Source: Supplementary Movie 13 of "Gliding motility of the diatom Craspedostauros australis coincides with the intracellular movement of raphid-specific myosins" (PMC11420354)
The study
Raphid diatoms are single-celled algae with a rigid silica wall that glide on surfaces, using a longitudinal slit in the wall called the raphe. The authors tag actin and four raphid diatom-specific myosins (CaMyo51A-D) with GFP in Craspedostauros australis and compare their behaviour inside the cell with the movement of the cell.

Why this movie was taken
It is one of the examples for the myosin CaMyo51C. A live cell expressing CaMyo51C-GFP on a coverslip is imaged by TIRF microscopy, which shows only what lies close to the glass. Upper panel: composite of CaMyo51C-GFP (green) and chloroplast autofluorescence (magenta), which is used to track the cell. Lower panel: GFP channel alone (grey), shifted and rotated to hold the cell in place and horizontal, so movement there is relative to the cell; the tilted black edges come from this registration. One frame every 0.1 s, printed clock from 0.0 to 25.0 s. Scale bar 5 µm.

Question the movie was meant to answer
Does the CaMyo51C-GFP signal move within the cell, in which direction in each half, and how does this relate to what the cell as a whole is doing?

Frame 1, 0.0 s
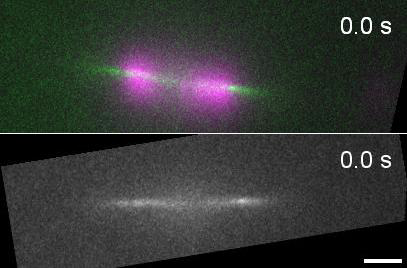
This is a single raphid diatom, locked in a rigid silica wall, so it cannot crawl by changing shape. In the prevailing model, actin bundles run just under the membrane along the raphe, and myosins walking on them pull membrane proteins coupled to adhesive strands secreted through the slit. Strands stuck to the glass would resist, so rearward pulling should drive the cell forward. The experiment asks whether CaMyo51C behaves like such a motor: whether it travels along the raphe, which way in each half, and whether its travel tracks gliding.

At this moment CaMyo51C is concentrated in a narrow line along the cell's long axis, about 20–25 µm long and close to the glass. That is where raphe-associated actin should lie, although actin is not labelled here. The line extends beyond both chloroplasts toward the poles and weakens to a diffuse haze at mid-cell, probably where the central nodule interrupts the raphe. The motor is unevenly loaded: one half carries a compact bright patch just outside its chloroplast, while the other has a longer, more even streak. The patch may be a cluster of motors or cargo, or a stretch closer to the glass. One frame cannot show whether cell or motor is moving.

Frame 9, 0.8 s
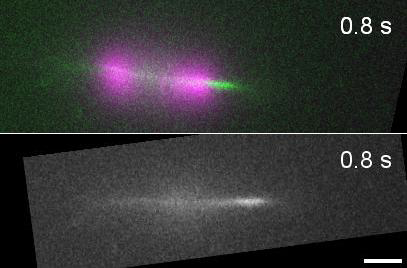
The cell is gliding toward the pole opposite the bright CaMyo51C patch: both chloroplasts advance together by about 2.6 µm in 0.8 s, roughly 3 µm/s, with most of the travel after the first 0.3 s. In the trailing half CaMyo51C moves the opposite way. Its brightest point shifts by under 1 µm, but a brighter stretch runs about 2 µm toward the trailing pole between 0.2 and 0.8 s, near 4 µm/s relative to the cell. The cell moves at about the same speed over those moments, so this stretch nearly holds its place over the glass. That fits motors pulling anchored strands rearward, though the strands are not visible, and strands dragging passive motors would look the same.

In the leading half, CaMyo51C loses over 40% of its signal with no distinct patch to follow inward, so no direction can be assigned. Motors may have left, or the leading end may have lifted out of the TIRF field. C. australis is known to lose contact along one raphe branch while gliding [PMC13056149].

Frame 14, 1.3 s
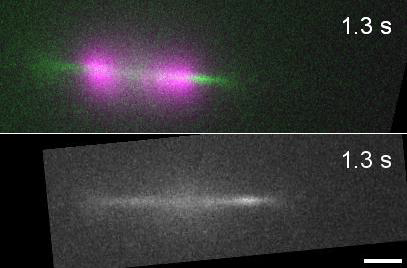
The cell speeds up, and CaMyo51C keeps running rearward in its trailing half. Both chloroplasts advance together by about 2.4 µm in 0.5 s, near 5 µm/s. The main trailing patch dims slightly and its brightest point stays nearly fixed relative to the cell, but the stretch that set off earlier continues to the trailing pole, covering about 1.5 µm at roughly 3 µm/s and fading on the way. The steady peak therefore hides movement: probably motors leave the patch toward the pole while others replace them. At this speed the moving stretch is carried slightly forward over the glass, so it is not rigidly anchored there.

In the leading half, CaMyo51C reappears as a line beyond the chloroplast, with haze near the pole. Its return as a whole, without a front moving in from either end, would fit the leading end settling back toward the glass, although motor arrival could contribute. No inward-moving cluster is distinct enough to assign a direction there.

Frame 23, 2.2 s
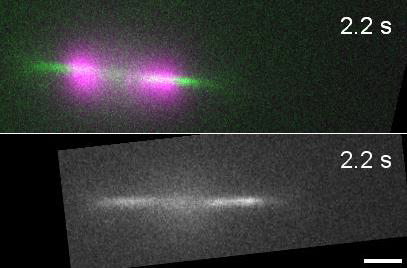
The cell is still gliding the same way but losing speed: the chloroplasts advance together by about 2.2 µm in 0.9 s, averaging a little over 2 µm/s and slowing further toward the end. CaMyo51C does not fall away as gliding slows. Its signal resolves into two line segments, one in each half, separated by a dimmer mid-cell gap. This supports the earlier guess that the nodule interrupts the raphe-associated track.

In the trailing half, the brightest point stays almost fixed relative to the cell, but new signal appears beneath the inner part of the chloroplast at about 1.7 s and moves outward by roughly 1.5 µm in 0.5 s, near 2.5–3 µm/s. CaMyo51C thus still runs rearward there, now feeding in from the mid-cell end of the branch. In the leading half, haze gives way to a sharper, brighter streak without clear travel. Because both halves gain signal, simple rocking does not explain everything; motors may be loading onto actin, or the whole cell may be settling flatter. Weaker strand grip or added drag could slow the cell while the motors keep moving.

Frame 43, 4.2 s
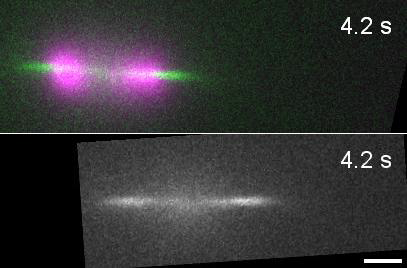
The cell nearly stalls and then starts gliding again in the same direction, yet CaMyo51C keeps running rearward in its trailing half. The chloroplasts advance together by only about 1.3 µm over the first 1.7 s, then 0.9 µm more in the last 0.3 s, about 3 µm/s. Through the near-stall, successive brighter stretches of trailing CaMyo51C leave the chloroplast region for the pole at roughly 3–6 µm/s, several times faster than the cell. Motors, or whatever carries them, therefore move without matching cell travel. Strands anchored to the glass and dragging passive motors could not outrun the cell in this way. Probably motors were slipping past strands, or working on unattached ones.

As the cell picks up speed it pivots by about 3°, and a fainter stretch of leading CaMyo51C starts inward from near its pole, also rearward. A rigid cell would turn this way if held mainly at one adhesion site off its centre of drag, so probably a contact slipped or was replaced. The mid-cell gap persists.

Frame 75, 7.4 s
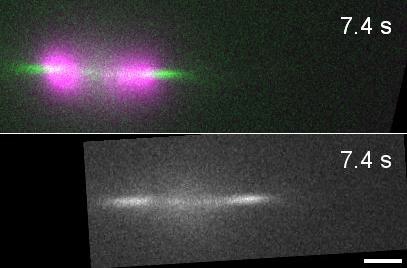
The restart proves to be a brief lurch, and CaMyo51C movement dies away with it. The cell advances about another 1 µm in the same direction over the first 0.5 s, then essentially stops for the remaining 2.7 s, wavering by no more than about 0.3 µm. During the lurch a last brighter stretch of trailing CaMyo51C runs to the pole at nearly 4 µm/s, while fainter leading signal moves inward from near its pole at about 3 µm/s. Both are rearward, as expected if both raphe branches pull the same way.

Trailing flow fades within about a second of the cell stopping, and from about 5.5 s neither half shows coherent travel. CaMyo51C nevertheless stays in both halves at much the same brightness, so halting does not require the motor to leave the raphe region. Probably the motors are now inactive or held by strands that do not yield. Opposing pulls with motors stalled under load would look the same. Motors moving singly within an evenly labelled line could still escape notice.

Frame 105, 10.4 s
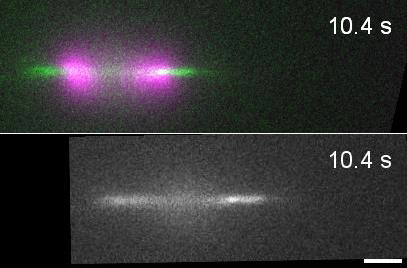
The cell reverses, and CaMyo51C in its formerly trailing, now leading half reverses with it. The chloroplasts move together about 2.3 µm back along the original path from about 7.9 s, creeping at first and reaching about 2 µm/s at the end, while the cell pivots by about 2°.

In the leading half, two brighter stretches travel inward one after the other, the first from about 7.9 s at roughly 2 µm/s and the second from near the pole at 9.0 s at about 3 µm/s. They carry the CaMyo51C peak nearly 2 µm toward mid-cell. This direction is opposite to that during the earlier glide, so motion in this half has switched with gliding. In the other half the dimmer signal spreads slightly toward its pole, less certainly. The mid-cell haze and chloroplasts do not shift this way, which argues against a registration artefact.

The leading peak stays almost fixed over the glass while the cell slides past it, as expected if motors pull anchored strands. The moving stretches outpace the cell, however, which passive drag by such strands would not explain. What switched the direction is not visible.

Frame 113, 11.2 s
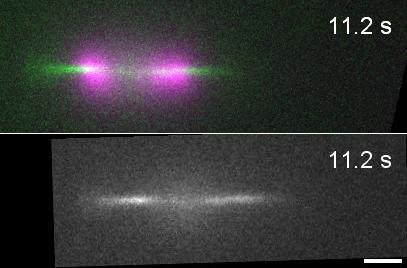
The cell lurches further in its new direction, advancing about 2.2 µm in 0.8 s. Most of that comes in the first 0.4 s, near 4 µm/s, before it slows to roughly 1.5–2 µm/s, so force or grip is again released in a burst.

CaMyo51C now moves toward mid-cell in both halves. In the leading half the inward movement continues: the peak shifts about another 1.5 µm inward and its compact patch thins into a longer, dimmer streak. In the trailing half a bright stretch sets off from near the pole and travels inward by about 3 µm at 4–5 µm/s relative to the cell. The outer end of the trailing signal follows it, so this is travel rather than brightening in place. This movement is forward, with gliding, and faster than the cell, so glass-anchored strands cannot be dragging it passively.

Probably motors in the trailing branch have begun working against those in the leading branch, and their pull helps brake the cell. A changing zone of contact with the glass could contribute to the brightness changes.

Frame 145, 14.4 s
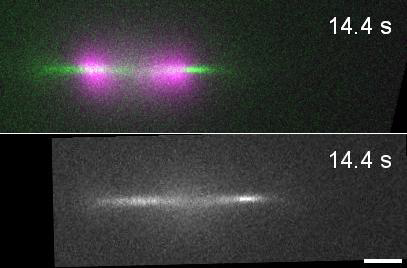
The cell's lurch dies out and it reverses again, as CaMyo51C in one half changes direction. Both chloroplasts creep forward by a little under 1 µm, linger near the turning point at about 12.3–13.3 s, then drift back about as far, nearing 1 µm/s, so net travel is almost zero.

As the cell creeps to a stop, CaMyo51C still travels toward mid-cell in both halves, near 2–3 µm/s, with another fast stretch leaving the leading pole at about 11.6 s. Then, from about 12.8 s, signal in the half that had been leading runs outward by over 3 µm and gathers into a compact patch just outside its chloroplast. The other half keeps moving inward, slowing to about 1 µm/s, and its streak reaches farther toward mid-cell. Both halves now move rearward for the new direction.

The switch comes at or just before the backward drift becomes clear. That fits a tug-of-war in which opposed branches hold the cell until one changes direction, an explanation also proposed for reversals in this species [PMC13056149], although contact changes that tilt the cell cannot be excluded.

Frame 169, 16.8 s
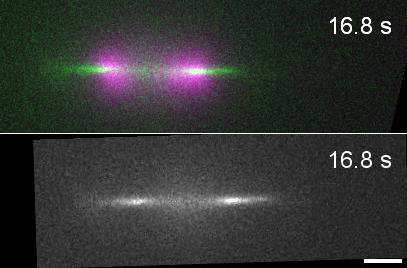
The cell stalls for about a second and then reverses again, toward the half holding the bright CaMyo51C patch. Its chloroplasts barely move until about 15.2–15.6 s, then advance together by about 2.4 µm in uneven steps, averaging roughly 2 µm/s.

The patch first brightens near the pole, and movement within it has turned inward by about 14.7 s, at or shortly before the cell's own turn and well before it moves off. As the cell glides away, this now-leading patch travels nearly 2 µm inward relative to the cell, at about 1.5 µm/s, staying almost fixed over the glass. In the trailing half, the broad streak withdraws its inner end by about 2 µm and condenses outside the chloroplast, with at most weak poleward travel. Both changes run rearward, as at the 10.4 s reversal.

Probably the leading motors engage strands already stuck to the glass and pull against them until the resistance gives way. Passive drag of this patch by such strands would look alike once the cell is moving, but would not turn it inward beforehand. Sharp signal in both halves argues against simple rocking.

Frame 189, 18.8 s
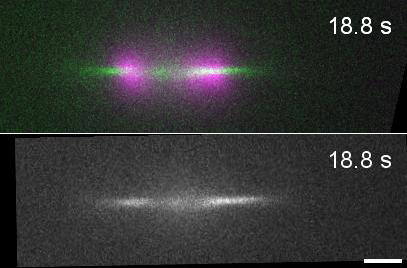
The cell settles into a steadier glide in the same direction: both chloroplasts advance together by about 2.4 µm in 2 s, mostly at 0.7–1.6 µm/s, without the earlier stalls.

In the leading half, rearward CaMyo51C movement continues. The patch moves on inward, its brightest part shifting about another 1.5 µm toward mid-cell as it spreads. Behind it, fainter stretches leave the pole in turn and follow at roughly 2.5–3 µm/s, so the long streak is a train of inward-moving signal. These stretches move faster than the cell, so they slide rearward over the glass; probably their motors are only loosely coupled to anchored strands.

In the trailing half, the bright peak holds until about 17.3 s, then a stretch of it runs inward for some 4–5 µm at about 4 µm/s, and the branch is left dimmer by about a quarter. That travel is forward, with gliding, so the two branches again move CaMyo51C toward mid-cell and oppose each other. The cell nevertheless keeps going, probably because the leading branch grips better or carries more working motors.

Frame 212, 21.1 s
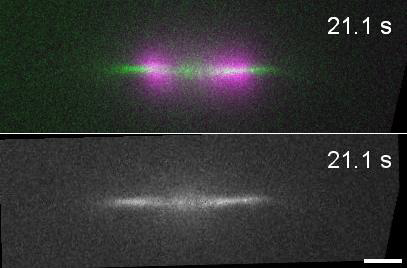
The cell keeps gliding the same way and picks up pace, while CaMyo51C streams rearward in its leading half. Both chloroplasts advance together by about 3.2 µm in 2.3 s, slowing near 19.6–20.0 s and then averaging close to 2 µm/s, with a faster step near 21.0 s.

In the leading half, fresh stretches of CaMyo51C run inward at about 19.2–20.0 and 20.2–21.0 s, near 4 µm/s, faster than the cell. Each fades as it approaches mid-cell, so the streak's outline changes little although its contents keep moving. The half weakens overall, so more signal at the glass is again not needed for more speed; motors may disperse at the inner end.

In the trailing half another stretch moves inward, from about 19.7 to 20.6 s at roughly 3 µm/s, opposing the leading half. The slowest gliding falls partly within this bout, and the faster step follows its end. This timing fits a trailing branch that brakes the cell while its motors run forward, though one coincidence cannot show cause, and strand release could also free the cell.

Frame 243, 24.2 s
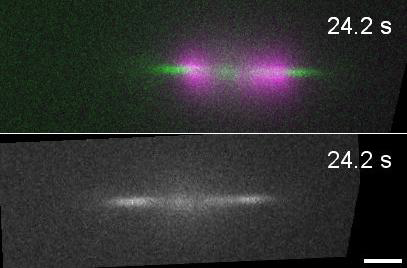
The cell keeps gliding the same way, near 1 µm/s until about 23.4 s, apart from a faster step at the start, then surges by about 2 µm in 0.4 s, near 5 µm/s, before easing. Both chloroplasts advance together by about 5 µm in 3.1 s, with no stall or reversal.

CaMyo51C still moves rearward in the leading half. Its inner stretch creeps toward mid-cell at about 1 µm/s and later faster, fading as it goes, while new signal leaves the pole at about 22.6 s and runs inward at 4–5 µm/s, forming the compact patch seen near 23.2–23.5 s. Another stretch sets off from the pole at about 23.8 s. New arrivals outside and losses inside leave the streak looking concentrated nearer the pole, although its contents travel inward. In the trailing half the earlier inward travel is gone; any movement is weak and, if anything, poleward.

As the cell surges, both halves, the mid-cell haze and the chloroplasts all dim together. That suggests the whole cell lifts slightly or is less well lit, so the patch's loss then need not mean motors dispersed. Probably a resisting contact let go.

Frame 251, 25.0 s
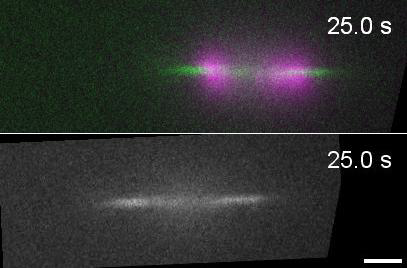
The cell keeps gliding the same way and accelerates, with fast rearward CaMyo51C movement in its leading half. Both chloroplasts advance together by about 2.5 µm in 0.8 s, near 2 µm/s until about 24.5 s and then roughly 4 µm/s.

A stretch of CaMyo51C already leaving the leading pole sharpens into a compact patch by about 24.5 s and runs inward, covering about 4 µm between 24.2 and 24.9 s. It then loosens into a streak lying under the chloroplast. At 5–6 µm/s relative to the cell it outpaces the glide, so it slides rearward over the glass. Strands anchored to the glass and dragging passive motors could not move it that fast; motors walking on actin, or riding on moving actin, could.

The trailing streak keeps its peak, with only a faint poleward spread and no sign of inward travel against the leading half. Fast leading flow with little visible opposition fits the cell's higher speed, although changing contact with the glass also alters what is seen.

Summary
A raphid diatom cannot crawl by changing shape. In the prevailing model, myosins on raphe-associated actin pull secreted adhesive strands rearward, driving the cell forward. Here CaMyo51C lines the long axis as two segments with a dimmer, hazy gap at mid-cell, probably at the central nodule. The cell glided one way at up to about 5 µm/s (0–2.2 s), slowed, lurched briefly (to about 4.7 s) and stalled. It reversed from about 7.9 s, surging at 10.4–11.2 s, and turned back at about 12.3–13.3 s. After a stall near 15 s it reversed again and glided one way to the end, covering about 11 µm between 18.8 and 25.0 s. CaMyo51C stayed in both halves throughout, but brighter stretches of it travelled along them at roughly 1–6 µm/s. In the brighter half they ran poleward while that half trailed (0–5 s), were not seen while the cell was stopped (5.5–7.4 s), and ran inward while it led (7.9–12.3 and 14.7–25.0 s). The dimmer half often moved inward, even when trailing. Probably the two branches cooperate or oppose each other, and strand grip sets how far this moves the cell; neither strands nor actin are labelled.

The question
Largely answered. CaMyo51C moves within the cell. In the brighter half its direction was opposite to gliding nearly all the time the cell moved, and switched close to each reversal: poleward at 0–5 and about 12.8–14.4 s, inward at 7.9–12.3 and 14.7–25.0 s. In the dimmer half, signal ran inward at about 3.7–4.8 s (leading, rearward), 10.1–14.4 s (trailing at first, then leading) and 17.3–18.6 and 19.7–20.6 s (trailing, forward); poleward travel there was at best weak. So both halves at times moved CaMyo51C from the poles toward mid-cell, opposing each other. Direction is therefore not fixed by gliding in every branch. Flow speed often exceeded gliding speed, and signal strength did not track speed. Drag by glass-anchored strands cannot explain stretches that outran the cell or moved forward in the trailing half. The movie cannot tell whether CaMyo51C walks, rides on moving actin or is carried by another myosin, nor whether it drives gliding.

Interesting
First, CaMyo51C stretches often travelled faster than the cell, and ran at 3–6 µm/s during the near-stall at 2.2–3.6 s, while the bright patch at 15–17 s stayed fixed over the glass. Motors may slip when strands are unattached and hold when they are anchored. Sure of the speeds within about a third, unsure of the cause. Label strands with beads or lectin during two-colour TIRF, and test motor-dead CaMyo51C.

Second, the halves moved CaMyo51C in opposition at 10.4–12.3, 17.3–18.6 and 19.7–20.6 s, and the cell turned at about 12.3–13.3 s as one half switched. Tug-of-war between raphe branches has been proposed for reversals in this species [PMC13056149]. Fairly sure of the opposed flow, tentative about its role. Measure traction under each branch together with motor flow in many reversals.

Third, motion came in stalls and bursts, with a pivot of about 3° near 4 s and dimming of the leading end near 0.8 s. This suggests release and re-forming of discrete contacts. Fairly sure of the bursts, less of the mechanism. Vary surface adhesiveness, or image contacts by interference reflection microscopy, with a membrane marker to control for distance from the glass.

